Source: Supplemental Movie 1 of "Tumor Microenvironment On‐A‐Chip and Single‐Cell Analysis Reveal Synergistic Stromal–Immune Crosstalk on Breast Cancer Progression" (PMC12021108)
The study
The authors build a 3D microfluidic chip with a tumour region surrounded by a stroma region. They load triple-negative breast cancer cells with or without patient-derived cancer-associated fibroblasts and macrophages, and compare how the cells behave.

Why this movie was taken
It is the monoculture (Mono) condition, without fibroblasts or macrophages, for comparison with the co-cultures. Sum159 cells stably expressing mCherry (red) were loaded in Matrigel and collagen I; the adjoining stroma region is cell-free collagen I (2 mg/mL). Red fluorescence is overlaid on a transmitted-light image in one panel. Trapezoidal microposts separate the tumour and stroma regions. Coloured, numbered dots and lines (1-10) are manual tracks of individual cells; their colours are not cell markers. Recording began after about 48 h of culture at 10×, one frame every 45 min for about 16 h; the printed clock (h:min) runs from 00:00 to 16:30. Scale bar 50 µm.

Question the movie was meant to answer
How do individual cancer cells move in the 3D matrix when no fibroblasts or macrophages are present, in terms of speed, invasion and directedness?

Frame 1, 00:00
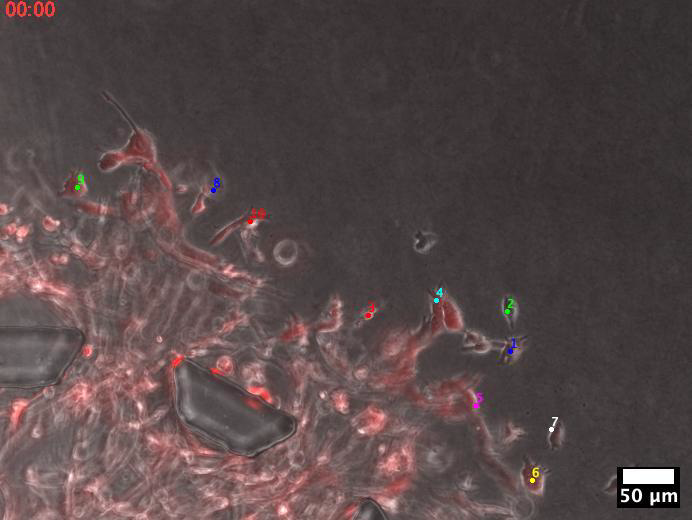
Sum159 cells, a mesenchymal-like triple-negative breast cancer line, are invading cell-free collagen I from a tumour compartment of Matrigel and collagen. With no fibroblasts or macrophages present, no other cell type can lay tracks, remodel fibres or supply chemokines, so the movie tests the cancer cells' own motility. In 3D collagen, such cells typically extend actin-driven protrusions, grip fibres through integrins, and pull the body and nucleus forward by actomyosin contraction, squeezing through pores or widening them with membrane-bound proteases such as MT1-MMP.

After about 48 h, invasion is already well under way. Cells pack the region around the microposts, and in the gap between two posts many lie elongated and roughly parallel, pointing toward the stroma, probably guided by confinement and aligned fibres. Beyond the posts, mCherry-positive cells form connected strands; the leading cell of one has sent a thin protrusion nearly 50 µm into empty matrix. Ahead of or beside the strands sit apparently separate cells, including 2, 7, 8 and 9, some spindle-shaped, others compact with short spikes. Collective and single-cell invasion thus seem to coexist, although contacts outside the focal plane could be missed. Speed and directedness cannot be judged from one frame.

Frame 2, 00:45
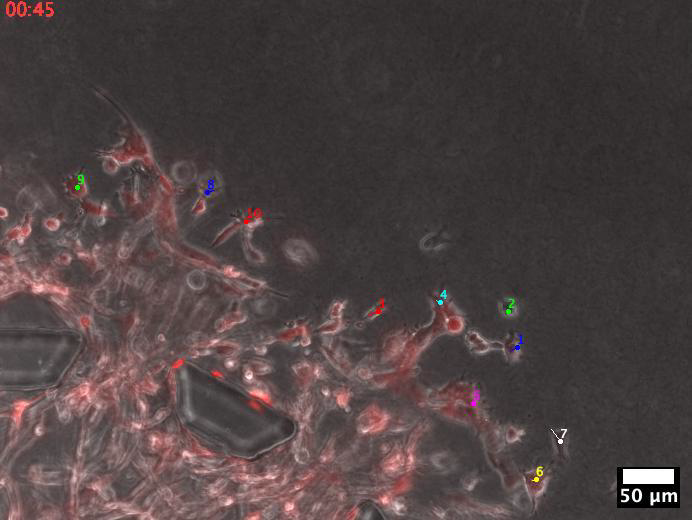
The cancer cells spend this first interval reshaping more than travelling, and they do not share a direction. Tracked displacements range from almost nothing (2, 9) to about 15 µm (7) in 45 min. Cells 1 and 3 gain roughly 8-10 µm, while 8 shifts slightly back toward the tumour. One step is too short to judge persistence.

The leading cell with the long protrusion keeps it and appears to lengthen it by about 10 µm, yet its body hardly advances and bristles with short spikes on the other side. Extension is thus running ahead of body translocation, probably because adhesions at the tip have not yet matured enough to support strong actomyosin pulling. Cell 6 also extends a thin process, whereas cell 2 shortens from a spindle to a compact form without moving.

Next to cell 4, its elongated neighbour becomes round and bright, consistent with either mitotic rounding or loss of adhesion; later frames should decide. Texture changes between the posts may partly reflect focus.

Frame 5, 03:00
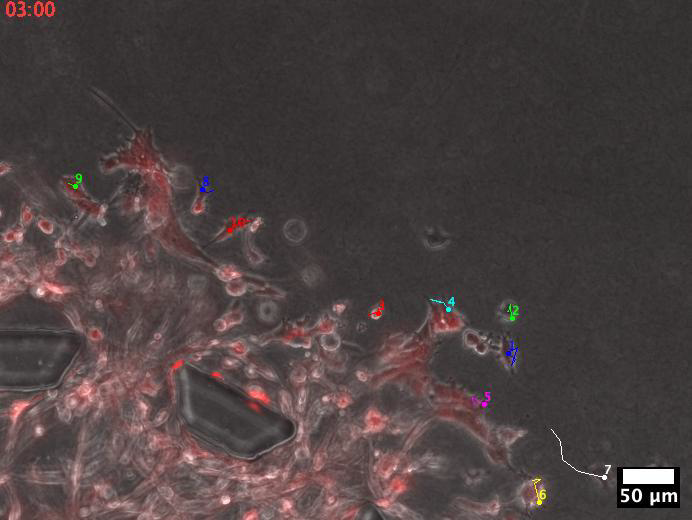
Cell 7 migrates persistently, while most other tracked cells push and pull without getting far. Its successive 45-min steps lengthen from about 17 to 25 µm (near 27 µm/h overall) and turn smoothly outward into empty matrix, so cell-free collagen permits fast movement by at least one cell. Its polarity, probably a stable front with a contractile rear, seems to be the rare ingredient.

Tracks 1, 4 and 9 advance, then backtrack or reverse, 3 rounds up in place, and 10 returns about 17 µm toward the tumour. Cell 6's marker shifts some 20 µm, mostly in the last step, but only to one edge of a body that moves less than 10 µm; the tracks follow cell edges as well as bodies and so mix probing with translocation. This mixture argues against a strong shared guidance cue.

The leading cell extends its protrusion to about 85 µm by 01:30-02:15, yet its body broadens rather than follows, probably still held by adhesions to its strand. The lower strand meanwhile draws its tip about 20 µm back from cell 6, so strands retract as well as advance.

The rounded neighbour of cell 4 stays round until 02:15, then appears to respread, which argues against death; mitosis remains possible, but two daughters are not clearly resolved.

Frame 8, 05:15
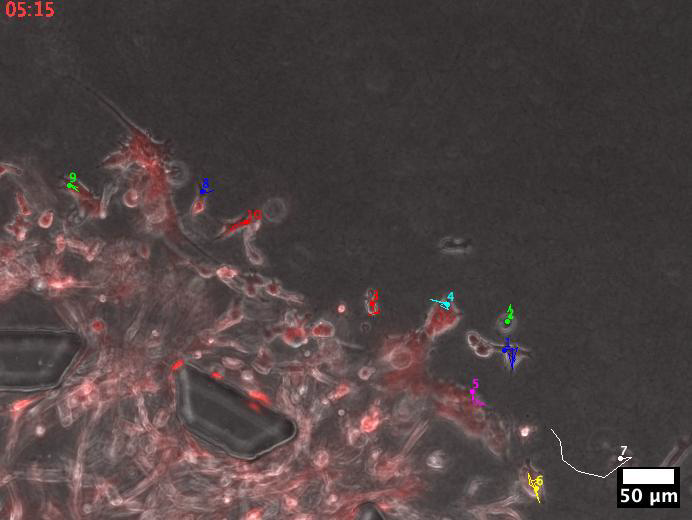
The most persistent migrant, cell 7, loses its directional run, so the stable polarity inferred earlier lasted only a few hours. It takes one more step of about 25 µm, swinging away from its earlier heading, slows to about 6 µm, then reverses by about 10 µm. Its front has probably lost dominance with no gradient to reinforce it, although local matrix resistance could also have stalled it. Persistence appears elsewhere instead: an untracked spindle ahead of the front elongates outward and gains about 17 µm, and another elongated cell beyond cell 7 extends away from the tumour.

The leading cell's protrusion collapses to about 40 µm by 03:45, then reaches 80-90 µm again by 04:30-05:15 along the same line while its body stays in place. It probably re-enters a path it had already opened in the collagen, although a tip moving in and out of focus could exaggerate the change.

Cell 1's bridge to its neighbour is interrupted at 03:45 and visible again by 04:30, so such contacts are labile; cell 1 then sends processes out along a new axis with little net travel. Cell 6's marker jumps nearly 30 µm across a body that scarcely moves, cell 5 draws back toward its strand, and cell 10 regains the ground it lost. Near the lower strand's tip, a spiky cell retracts into a small bright sphere, through mitotic rounding or lost adhesion.

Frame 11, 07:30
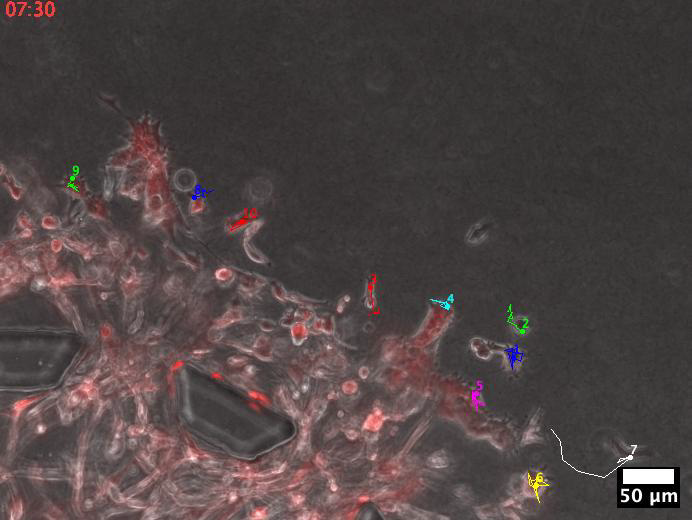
The leading cell gives up much of its long search: its protrusion shortens from nearly 90 µm at 05:15 to about 50 µm at 06:45 and 40-45 µm at 07:30, when the tip is thickened, while the body front creeps forward only about 10 µm. Retraction far exceeds advance, so tip adhesions probably gave way, although drift out of focus could hide part of the process.

Motility remains mostly exploratory. Cell 7 turns outward again but gains only about 10 µm in 2.25 h. The markers of cells 1, 5 and 6 swing back and forth, with cell 6's body almost fixed; cell 3 re-elongates outward, and the formerly static cell 2 shifts by roughly 10 µm. The untracked spindle ahead of the front travels some 28 µm in consistent outward steps, and the elongated cell beyond cell 7 leaves the field by 06:45, so persistence appears sporadically in different cells.

The sphere near the lower strand's tip respreads into a spiky cell, arguing against death. Behind the front, one mCherry-positive cell becomes two adjacent round profiles by 06:00 that flatten again by 07:30, consistent with division, and its neighbour has rounded by 07:30; proliferation may therefore help fill the invaded region.

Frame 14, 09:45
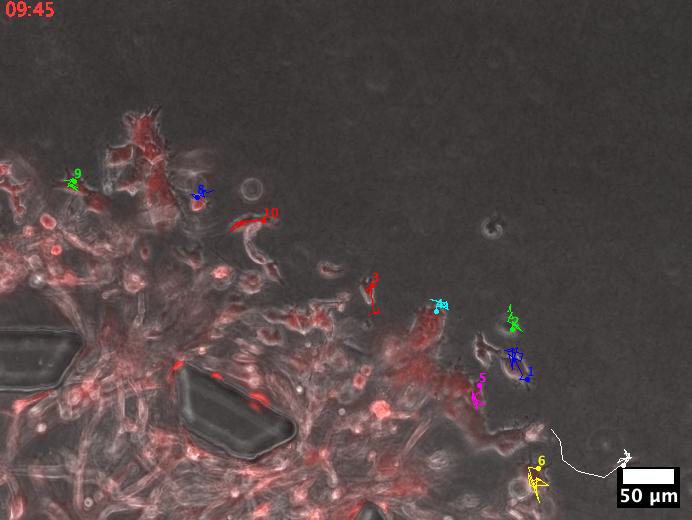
The invasion front remains exploratory: cells reshape and repolarise in short bursts, but no tracked cell sustains a run. Cell 1 makes the clearest change. It extends about 20 µm along a new axis by 08:15 and turns from spiky to smooth and elongated by 09:45, yet its thin bridge to its neighbour stays visible throughout, so this is elongation under tether rather than departure. Cell 6's marker jumps about 18 µm at 09:00 to one edge of a nearly stationary body, and cell 10 extends outward about 17 µm in the last 45 min. Cells 2 and 4 draw back, and 7 jitters without net outward gain.

The untracked spindle compacts into a round form and slows, adding about 14 µm, so its persistence is weakening. Between cells 3 and 10, a small cell becomes visible and moves roughly 22 µm in 1.5 h, either detaching from the front or entering focus.

Behind the front, the cell that had rounded by 07:30 gives way to two flattened cells side by side at 08:15, consistent with another division.

The leading cell loses the rest of its long protrusion by 09:45, keeping only short spikes. It has probably abandoned that direction rather than used the tip to haul itself forward. Meanwhile, the lower strand lengthens toward its spiky tip cell, restoring apparent continuity and suggesting that followers can reconnect with leaders.

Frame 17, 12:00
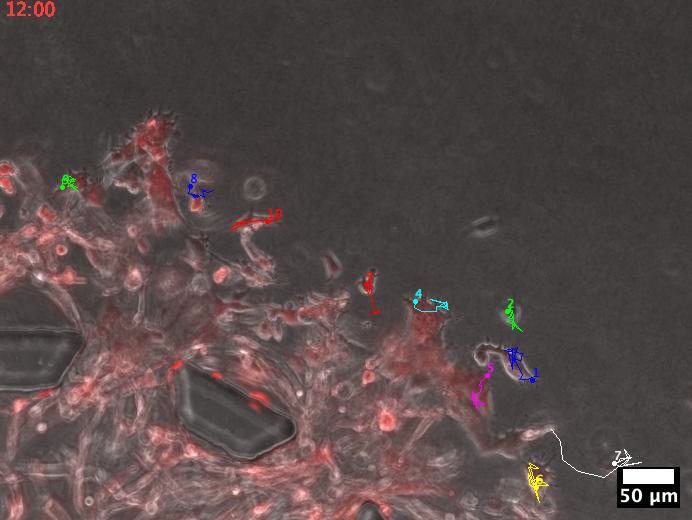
The cancer cells still reach into the matrix and withdraw rather than migrate steadily. The untracked spindle, until now the longest remaining outward run, re-elongates and peaks about 74 µm from its start at 10:30, then turns back and gives up about 17 µm by 12:00. Cell 10 also extends and slips back. Each reversal fits a front losing its dominance with no cue to stabilise it. Cell 7's track swings by about 20 µm, but the cell can no longer be made out beside the scale bar, so that movement is uncertain.

Modest outward consistency persists in cell 5, whose marker gains about 13 µm along its strand. Cell 4's marker runs about 20 µm along the front as the tip of its strand becomes blunt and spiky, and cell 6's drops nearly 20 µm across a body that barely moves, so both mainly record changing edges. The small cell between 3 and 10 swings its axis outward with little travel, so elongation alone does not produce migration.

Cell 1 stays tethered to its neighbour; the bridge thickens until the two form one curved chain. The bright tip cell of the lower strand elongates outward by 12:00. The leading cell grows no new long protrusion. Behind cell 4, two round cells remain side by side; they lay about 30 µm apart at 05:15 and came together since, so they are probably not daughters of one division.

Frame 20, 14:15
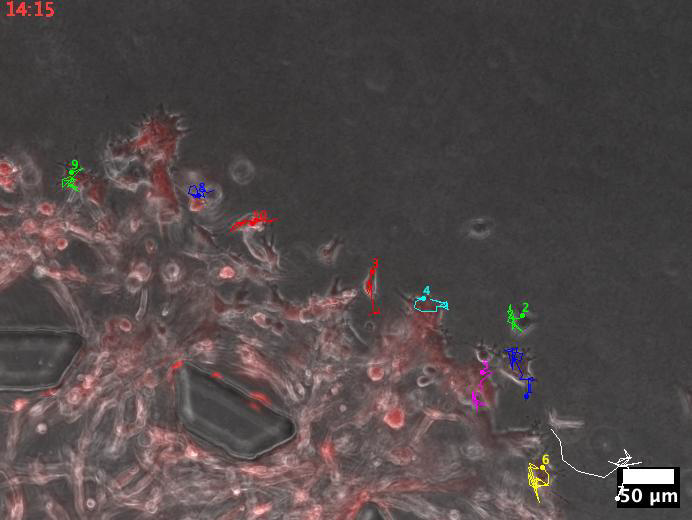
The invasion front loosens by breaking its cell-cell links rather than by moving forward together. The lower strand's elongated end cell is continuous with it at 12:45, but by 13:30 it sits apart, leaving a retracted, spiky stump. By 14:15 cell 1 has also parted from its neighbour, which is now compact, so the chain noted earlier was temporary. Contraction probably pulled weak junctions apart, although a link could lie out of focus.

Little net travel accompanies this loosening. The untracked spindle stays near where its reversal brought it, rounding up again, and cell 6's body keeps its place while its marker moves around the edge. Cell 9's marker leaves its spot by about 25 µm, then partly returns. Cell 7's track records its largest step yet, about 33 µm in the last 45 min, along the front rather than outward, but its end lies under the scale bar and the cell itself is not seen, so it is weak evidence of movement.

Behind the front, near cell 5, a dark-centred round cell with little mCherry at 13:30 is replaced by two half-sized round profiles at 14:15, as expected for mitosis. An mCherry-positive cell that appears round beside the posts by 12:45 has become a smaller round profile by 14:15; a second daughter is not clearly resolved.

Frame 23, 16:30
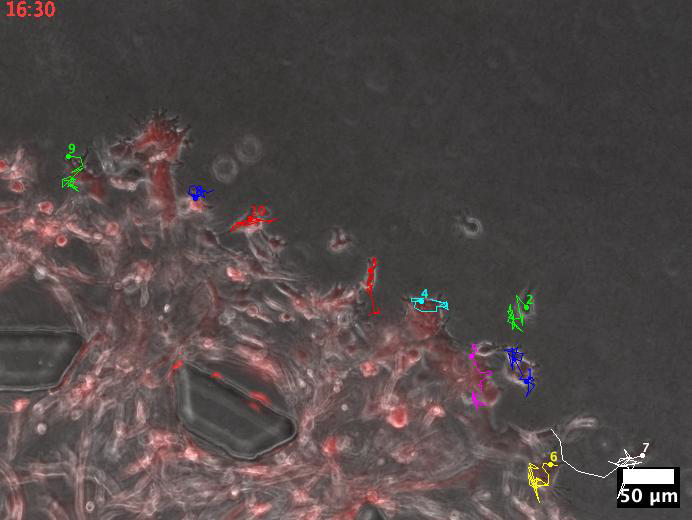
The cancer cells end the recording still probing and switching direction, with no shared outward migration. Cell 2 shows the pattern well: its marker surges outward about 29 µm by 15:45, but mainly because the cell stretches from about 40 to 60 µm; its body shifts only about 10 µm, and by 16:30 half the marker's gain is lost. Cell 6 widens one corner by about 15 µm and slips back, and 4's marker shuttles along the front. Only 5 and 9 edge outward, by about 15-18 µm. The untracked spindle drifts a further 12 µm back toward the tumour.

Cell 7's track reverses by about 40 µm in one step, undoing the record step of the last note; as the cell was hidden then, the excursion may be a tracking error. A faint cell is visible again beside the scale bar, and the track finishes roughly 90 µm from its start, mostly owing to its early run.

A thin link from cell 1 to its neighbour reappears at 15:00 and again at 16:30, and the lower stump reaches toward its detached end cell, so lost contacts can apparently re-form. Behind the front, between cells 10 and 3, long tapered processes point outward while the cord near 3 frays into short spikes.

Motility is thus intact without fibroblasts or macrophages; what is scarce is persistence, probably for want of stable polarity cues. The matrix may also contribute: in other work, cells in 2-2.5 mg/mL collagen moved more slowly and protruded less directionally than in 1 mg/mL (PMC4589685). Only the co-cultures can test the stromal part.

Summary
Sum159 cells invade cell-free collagen without stromal partners, cycling through protrusion, contraction and repolarisation, but rarely turn this into sustained travel. At 00:00, strands, spindles and compact spiky cells already lie beyond the posts. Cell 7 makes the fastest run, roughly 25 µm/h until 03:00, then stalls and reverses by 05:15. An untracked spindle moves about 74 µm outward by 10:30, then drifts some 32 µm back. Cell 6 keeps sending out processes while its body stays within about 10 µm of its start.

The leading cell lengthens its protrusion to about 85 µm by 01:30, draws it in to about 40 µm at 03:45, extends it along the same line to nearly 90 µm by 05:15 and loses it by 09:45, while its body front creeps forward only some 20 µm. Adhesion and traction at the tip were probably insufficient, though neither was measured. Links detach and reconnect: cell 1's bridge to its neighbour is interrupted at 03:45, restored by 04:30, lost at 14:15 and visible again by 16:30; the lower strand loses its end cell by 13:30. Some cells round up and respread, and a few behind the front probably divide (by 06:00, 08:15 and 14:15). By 16:30 the area occupied by cells has grown only about 10%, part of which may be focus.

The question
The movie answers the question partly. Tracks move in bursts, often 10-25 µm per 45 min, with path speeds of about 7-20 µm/h, but these are upper limits for body speed because markers often follow cell edges and tips. Nine of ten tracks finish within about 50 µm of their start, and net distance is only 3-40% of path length; cell 7 ends about 90 µm away, and cell 10's marker ends near its origin. Directedness is therefore low; cell 7 before 03:00 and the spindle before 10:30 are the exceptions. Invasion continues locally but does not push the front steadily outward.

Ten hand-picked cells, a two-dimensional projection and 45-min sampling limit the estimates, and cell 7's track is unreliable from about 10:30 to 14:15, when the cell is not visible beside the scale bar. Whether fibroblasts or macrophages raise persistence requires the co-culture movies, and collagen density alone can influence motility (PMC4589685).

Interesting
1. Some of the most isolated cells show little mCherry: cell 2 and the untracked spindle are close to background and cell 7 is dim, although isolated cells 6 and 9 are bright. They may have silenced or diluted the reporter, or simply be thin or out of focus. Confidence is moderate for the pattern, low for the cause. Confocal stacks with a second, constitutive dye would separate these explanations.

2. The leading cell retracts a very long protrusion, regrows it along the same line within about 45 min, then abandons it. Extension may be uncoupled from the traction needed to move the nucleus, and an existing path in the collagen may guide regrowth. Confidence is high for the final retraction, moderate for the regrowth, low for the mechanism. Traction imaging with paxillin and nuclear reporters, plus perturbing myosin or MT1-MMP, could test it.

3. Cell-cell links break and apparently re-form at the front (03:45-04:30 and 13:30-16:30). Reversible adhesion may let cells switch between collective and single-cell invasion. Confidence is moderate, because links may lie out of focus. Faster volumetric imaging with membrane and cadherin reporters, followed by cadherin knockdown, would test it.

